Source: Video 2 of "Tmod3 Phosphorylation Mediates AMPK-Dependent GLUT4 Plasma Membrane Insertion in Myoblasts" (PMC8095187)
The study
The authors work with L6 rat myoblasts and ask whether tropomodulin 3 (Tmod3), a protein that caps actin filaments, has a part in how the energy-sensing kinase AMPK controls the glucose transporter GLUT4 and glucose uptake. They compare cells with Tmod3 knocked down, cells re-expressing normal or mutant Tmod3, and controls.

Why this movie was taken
It is the treated control, with a scrambled shRNA and so normal Tmod3. Cells stably express Lifeact-tdTomato, which labels F-actin (shown in grey). They were serum starved for 2 h; 2 mM AICAR, an AMPK activator, was added at time zero. Imaging is by TIRF microscopy, which shows only about 200 nm nearest the coverslip, the ventral side of the cell. One image every 15 s for 30 min, 121 frames. Single panel. The white square marks a representative region used for intensity measurement. Scale bar 10 µm.

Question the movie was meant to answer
Does F-actin near the ventral surface or at the cell edge change over 30 min after AICAR is added, and if so how, where and when?

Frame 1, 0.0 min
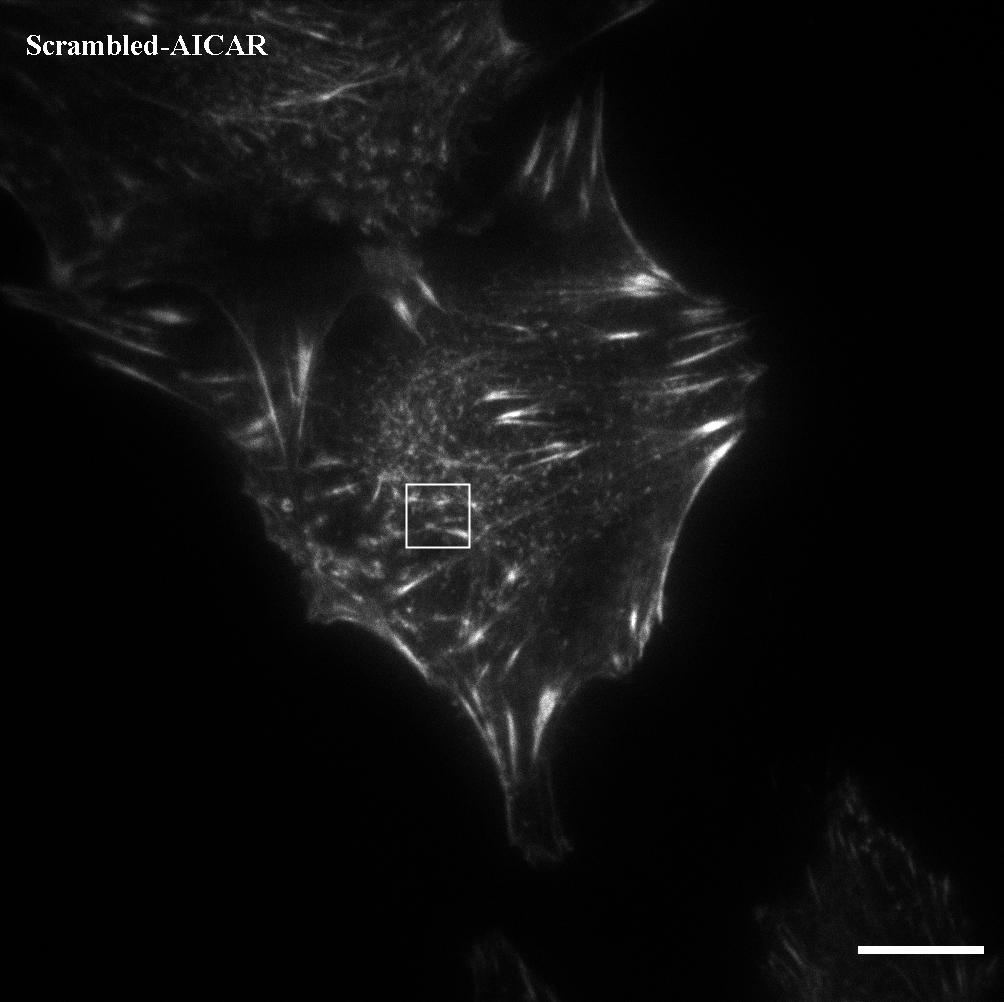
This L6 myoblast holds itself to the glass with contractile actin bundles, and between them lies a thinner cortical actin network, the layer that GLUT4 vesicles must cross or be tethered in to reach the ventral membrane. Filaments in such networks grow mainly at barbed ends and lose subunits at pointed ends; Tmod3 caps pointed ends and so slows their turnover. In other work, AICAR enters cells, is phosphorylated to the AMP mimic ZMP and activates AMPK, which in muscle promotes glucose uptake. The experiment asks whether that signal also remodels cortical actin when Tmod3 is present. Because ZMP must build up, a response would probably take minutes, so this frame serves as the baseline.

The starved cell is well attached and under tension: Lifeact marks thick, tapered bundles at its corners and tail, probably ending at focal adhesions, and smooth concave edges lined with actin span the gaps between anchor points. Under the cell body, F-actin forms a fine mesh of puncta and short filaments, with a few short bundles, some inside the measured square. Broad ruffles or lamellipodia are not evident, as expected without serum. Darker areas may have sparse actin or a membrane lifted beyond TIRF's reach.

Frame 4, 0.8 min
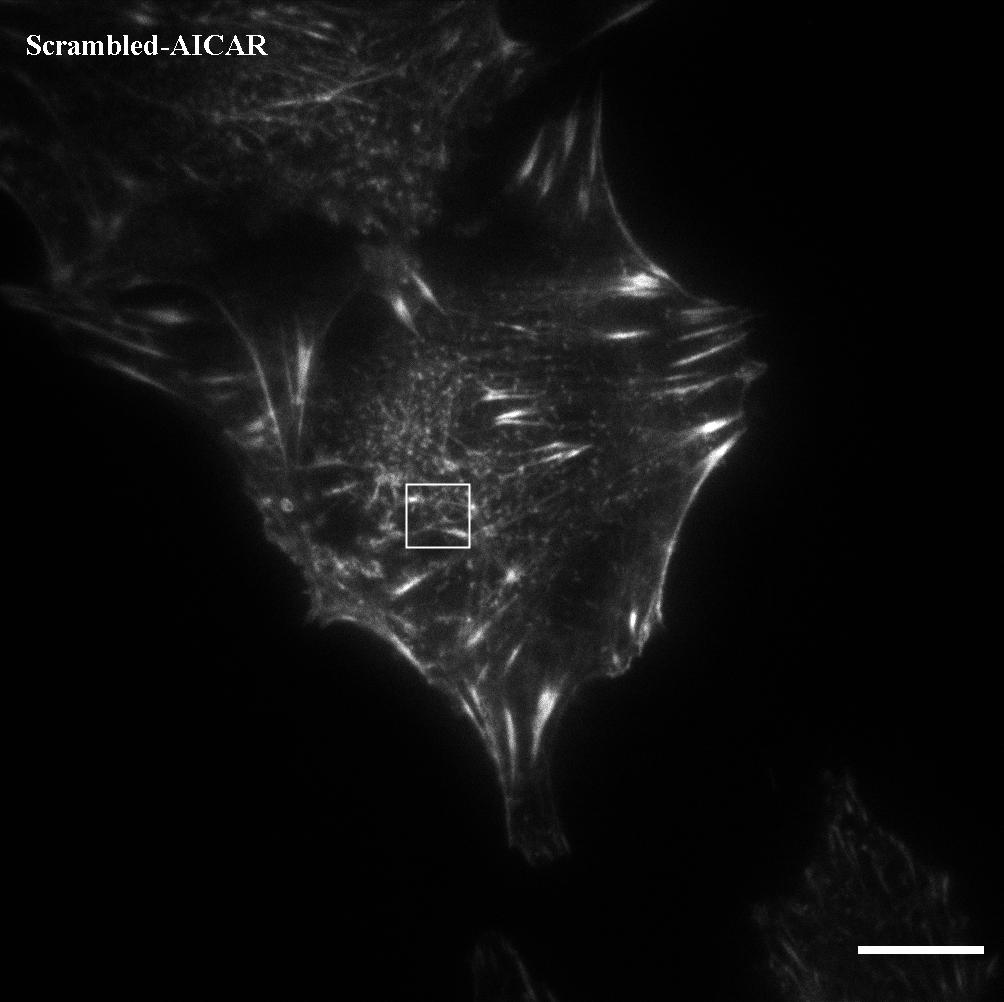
The cortical network is already turning over, but less than a minute after AICAR this is most likely its basal dynamics rather than a response. Between 15 s frames the puncta and short filaments under the cell body rearrange, including inside the measured square, with no clear net gain or loss of F-actin. Some of this flicker could also be membrane moving within the TIRF layer.

The tapered bundles at the corners and tail and the short central ones keep their places, as expected of actin that is crosslinked and anchored under tension. The cell therefore has two actin pools with different lifetimes, and the fast one could be reshaped within minutes if AMPK shifts assembly or pointed-end loss.

At the cell edge, a tiny actin-rich tip among the thick bundles, present from the first frame, changes shape without gaining actin or advancing. It is probably a small local ruffle; the rest of the outline holds. This looks like spontaneous edge activity and gives no sign of a response.

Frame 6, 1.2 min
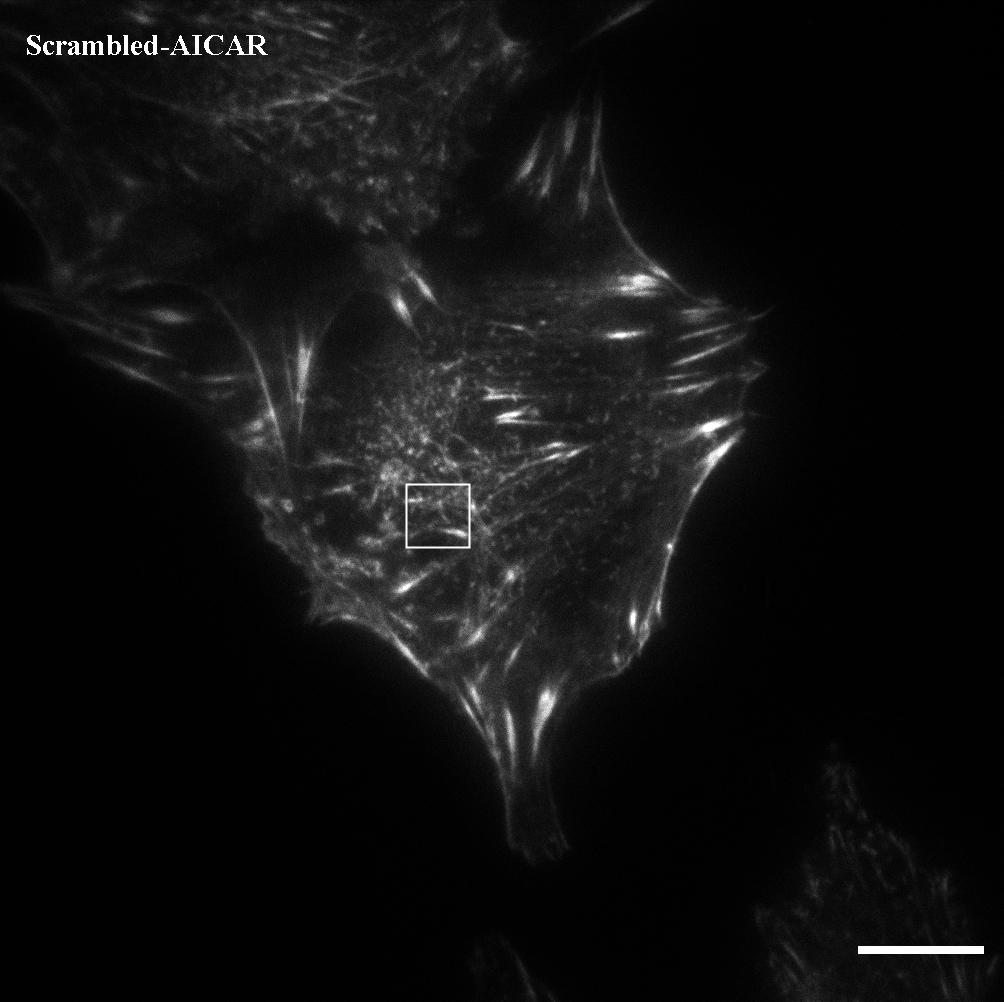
The fast cortical pool keeps turning over while the anchored bundles hold, so at just over a minute the cell still shows no network-wide response to AICAR. The fine mesh under the cell body thins in its upper part while a compact actin cluster brightens beside the measured square. Thin filaments fanning from the square toward the anchored side stand out more clearly, perhaps because the mesh around them has thinned or because filaments are being bundled. Inside the square, short filaments rearrange but the small bundle stays, with no evident net gain.

At the edge, fine actin spikes now project from the corner with the thick bundles, near the earlier tip. They are probably filopodia or small ruffles, built by barbed-end growth against the membrane. An actin spot also appears on the concave edge and lasts two frames, possibly a new nucleation site. These events remain isolated and could be basal activity, though edge protrusion now deserves watching.

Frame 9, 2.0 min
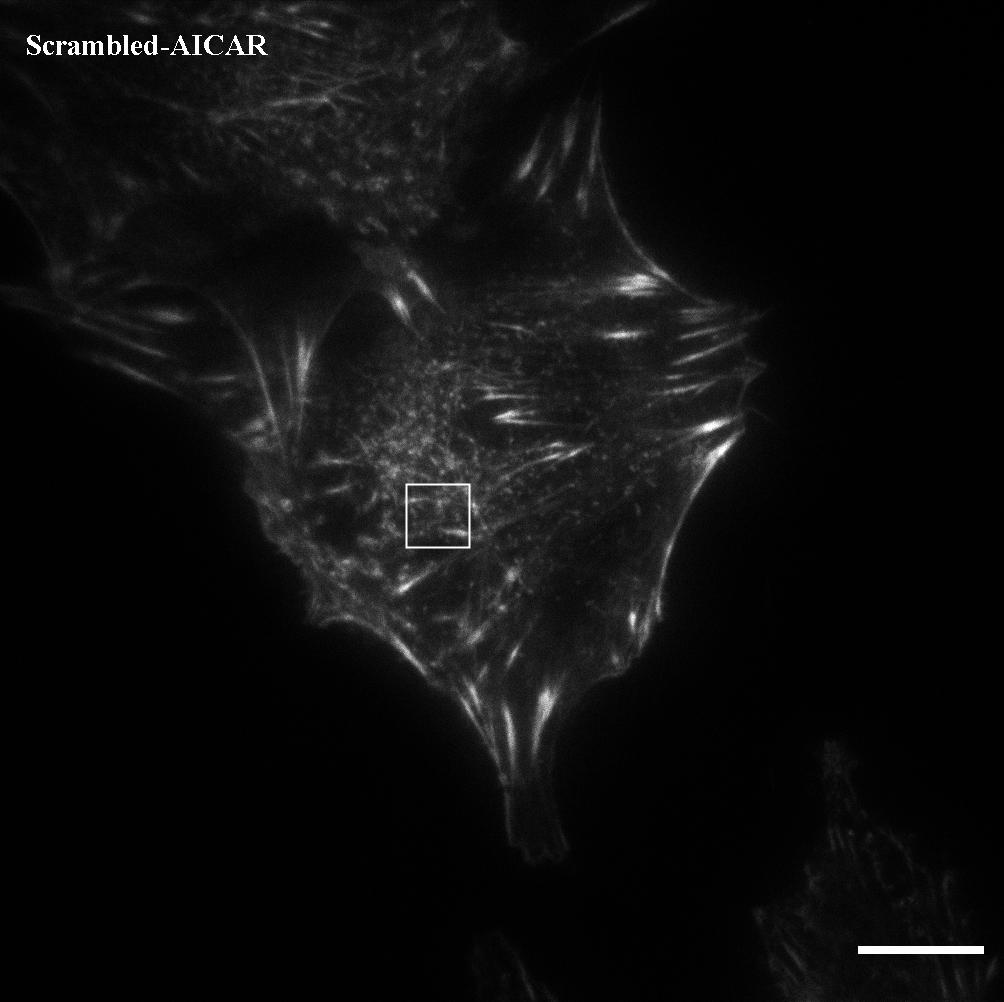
The cortical mesh keeps remodelling without a lasting net gain, so two minutes after AICAR the cell still shows no clear departure from baseline. The compact actin cluster next to the measured square loosens into a broader field of puncta and short filaments, and the mesh above it fills back in. The earlier thinning there was therefore a passing fluctuation, probably local assembly and disassembly or membrane shifting within the TIRF layer.

Inside the square, short filaments rearrange and the small bundle stays. It looks weaker at 2 min only because the whole field dims together, neighbouring cells included; relative to the rest of the cell it is unchanged, so this is no evidence of lost filaments or tension.

The anchored bundles at the corners and tail stay put. The actin spot on the concave edge has gone, so it seeded no protrusion. The fine spikes and small tip persist at the bundled corner, and a faint granular haze of F-actin first appears just inside its thickest bundle at 2 min, perhaps the start of local assembly. The activity has not spread along the margin, which fits basal, local edge dynamics.

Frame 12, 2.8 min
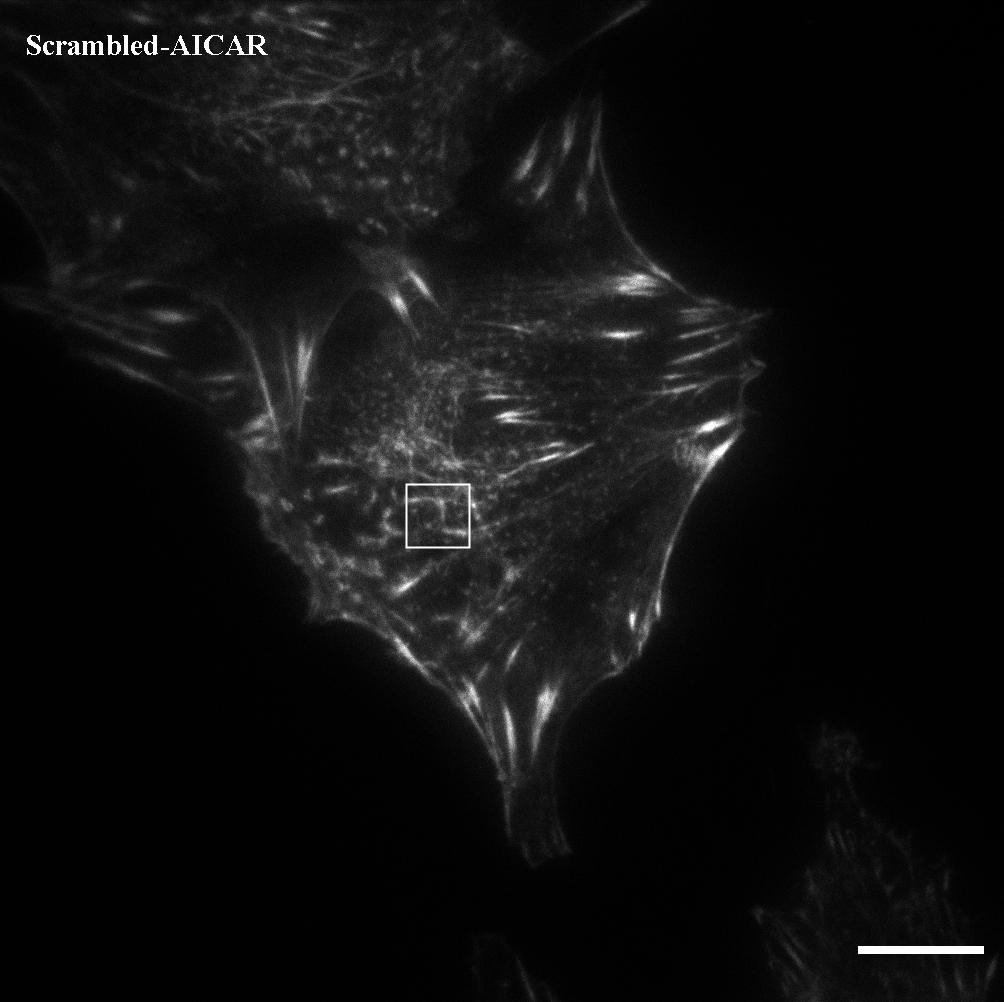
The cortical actin is shifting from a diffuse mesh toward more distinct strands and clusters around the measured square, a reorganisation rather than a clear gain in F-actin. A curved strand appears inside the square by 2.2 min and persists to 2.8 min, while short curved clusters stand out beside it as the mesh between them thins. Filaments are probably being gathered or bundled, perhaps by crosslinkers or myosin, though slightly sharper focus could contribute. The small bundle in the square persists too, slightly dimmer by 2.8 min.

Just inside the bundled corner, next to its thickest bundles, the faint haze becomes a broad, fuzzy actin patch by 2.2 min and remains. It could be new branched actin at an adhesion site or a ruffle folding inward. It is local, and the rest of the margin and the anchored bundles hold, so a response to AICAR cannot yet be told from basal remodelling.

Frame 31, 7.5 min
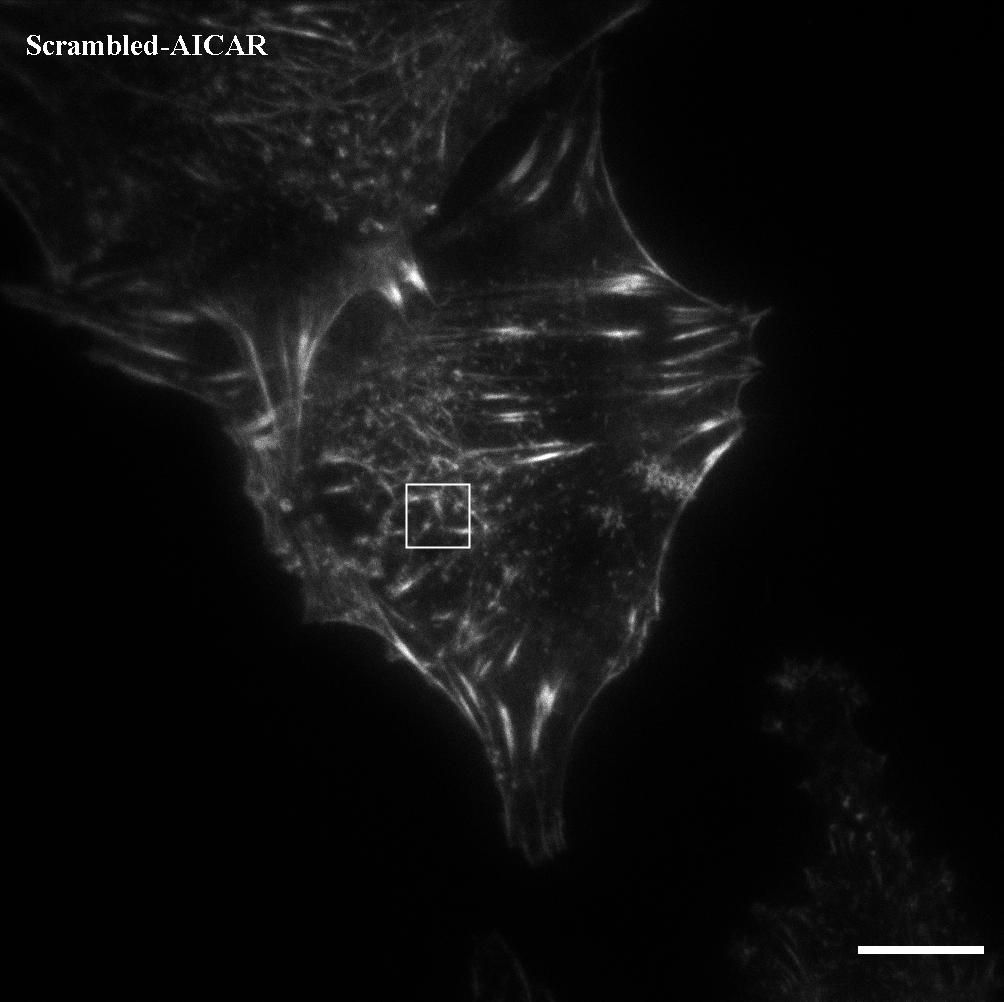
Between 3 and 7.5 min the cell opens up its ventral cortical network and begins local actin assembly, its clearest departure from baseline so far. The mesh above the square thins into separate short filaments and puncta, and the fine filaments that fanned toward the bundled corner largely give way to scattered puncta. They were therefore not maturing into stable bundles, as I suggested earlier. Disassembly, severing or loss of tension could explain this; bleaching alone would not change the texture.

From about 5.8 min, the patch beside the bundled corner grows into a granular cluster that spreads inward and along the concave edge. Smaller star-shaped clusters appear on a long bundle and, by 7.2 min, in the sparse cortex. These look like bursts of branched assembly, probably Arp2/3-driven, perhaps using recycled monomer.

Filaments inside the square rearrange without clear net gain, and most thick bundles hold. The timing fits ZMP build-up, but spontaneous actin waves remain possible.

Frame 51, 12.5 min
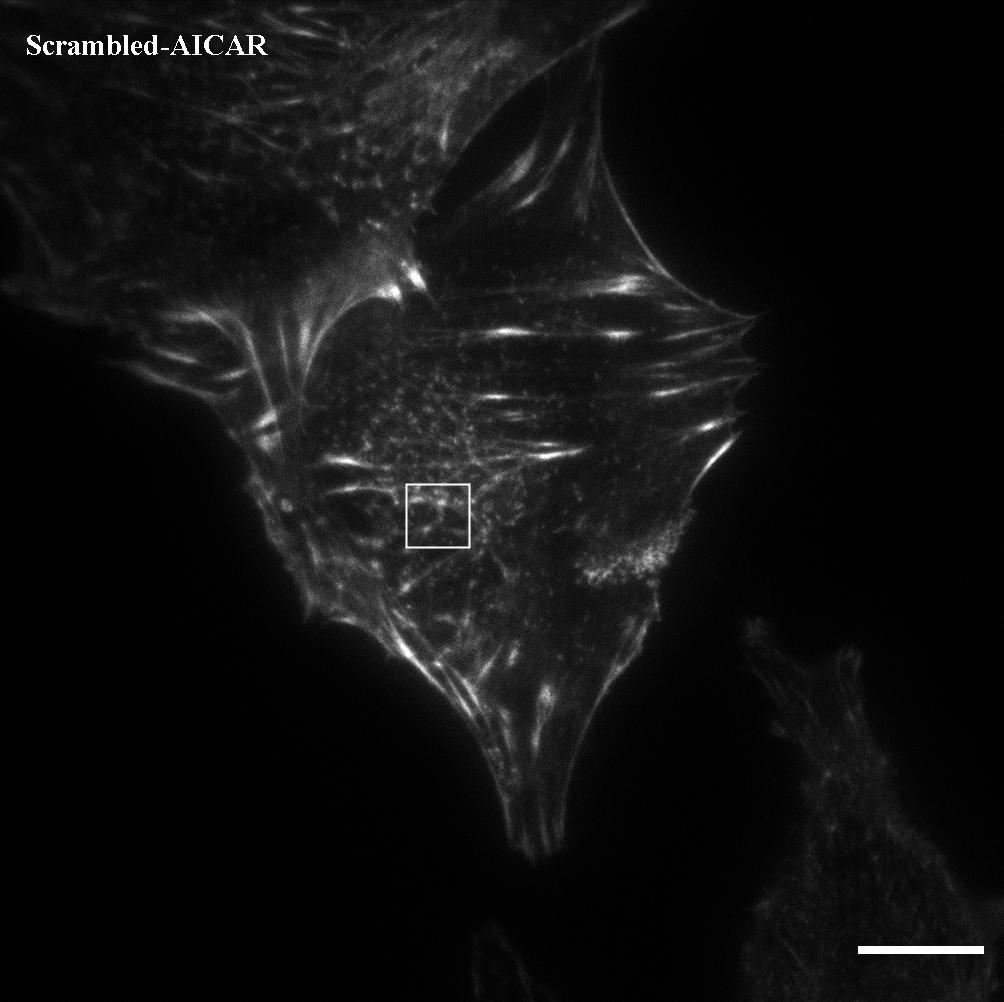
The cell now sends a wave of actin assembly across its ventral cortex, the most organised change since AICAR was added. It arises from two foci: the patch by the bundled corner and the star-shaped seed, which lies about 5 µm away across sparse cortex at 7.5 min. The seed grows on its own, is larger than the patch by 9 min, and the two merge into one granular cluster by about 10 min. The cluster hollows into a ring and breaks open by 11 min. The side nearer the corner then fades to a small remnant while a dense band moves on toward the margin and tail at roughly 1 µm/min, within the range reported for ventral actin waves in other cells (PMC3206032).

Probably, branched nucleation spreads into fresh cortex and delayed inhibition dismantles actin behind it; a signal spreading unseen between the two foci is possible. A podosome-like rosette is an alternative. The margin next to the cluster bulges only about 1 µm, so little of this assembly drives protrusion.

Above the square the mesh keeps thinning into puncta, while a short bundle near the square strengthens. Filaments inside the square rearrange without clear lasting gain. One cell cannot show that AMPK triggered the wave.

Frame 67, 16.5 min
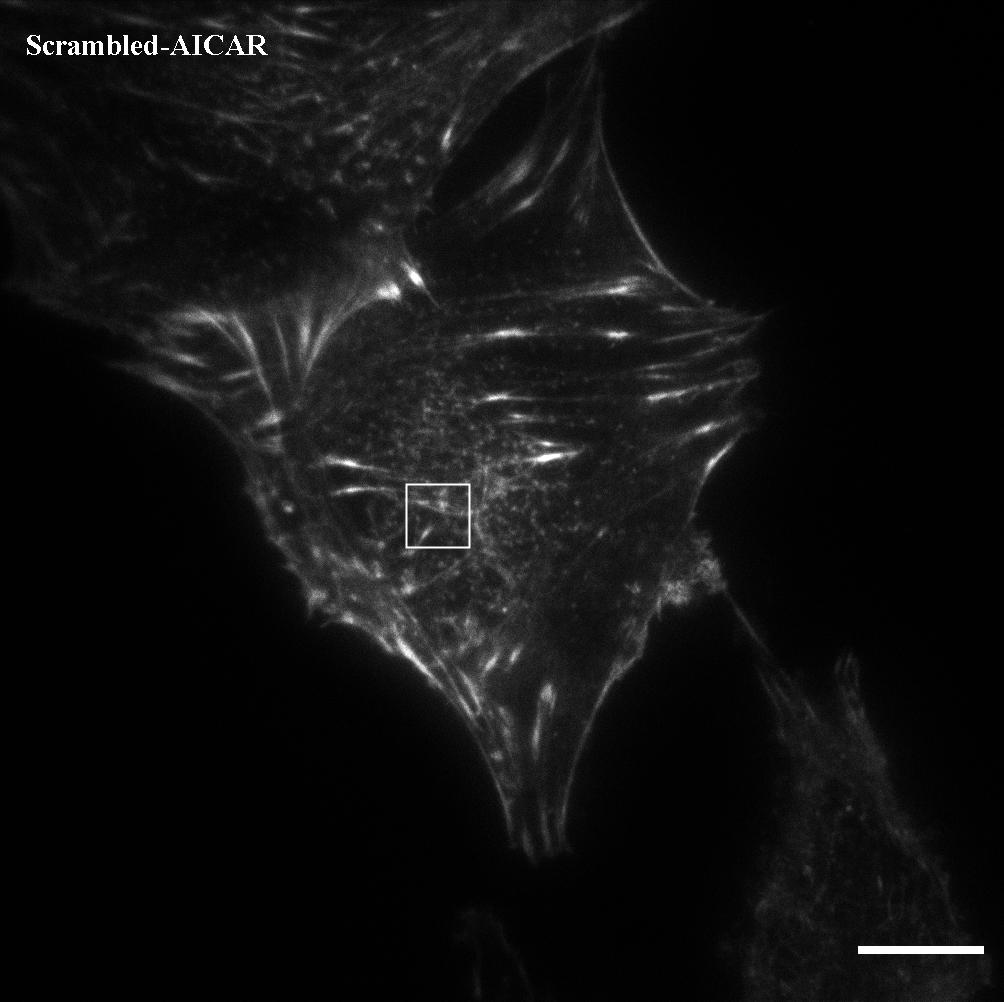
The wave of actin assembly has reached the cell margin, and there it now appears to push membrane outward. By 13.8 min the band breaks into a fading inner remnant and a compact cluster at the concave edge. The inner part is almost gone by 14 min, while the edge cluster spreads along the margin and, by 16.5 min, fills a ruffled bulge about 3 µm beyond the old edge. My earlier view that this assembly drives little protrusion therefore no longer holds. Branched filaments growing against the membrane probably produce the bulge, while the actin behind disassembles.

The neighbouring cell meanwhile sends a thin actin thread, probably a filopodium or retraction fibre, from its arm toward this margin. From 13 min its tip lies just clear of the edge, and by about 16 min the growing bulge meets it. It is therefore not a bridge stretched from an earlier contact. The wave and the first bulging precede the touch, so contact did not start them.

Beside the square, cortical puncta become denser, and inside it an oblique strand and a short bundle persist without a clear net gain. Most anchored bundles keep their places, but one of the largest, along the upper margin, has lost well over half its F-actin signal since the start, so the stable pool is being redistributed too. A causal link to AMPK remains unproven.

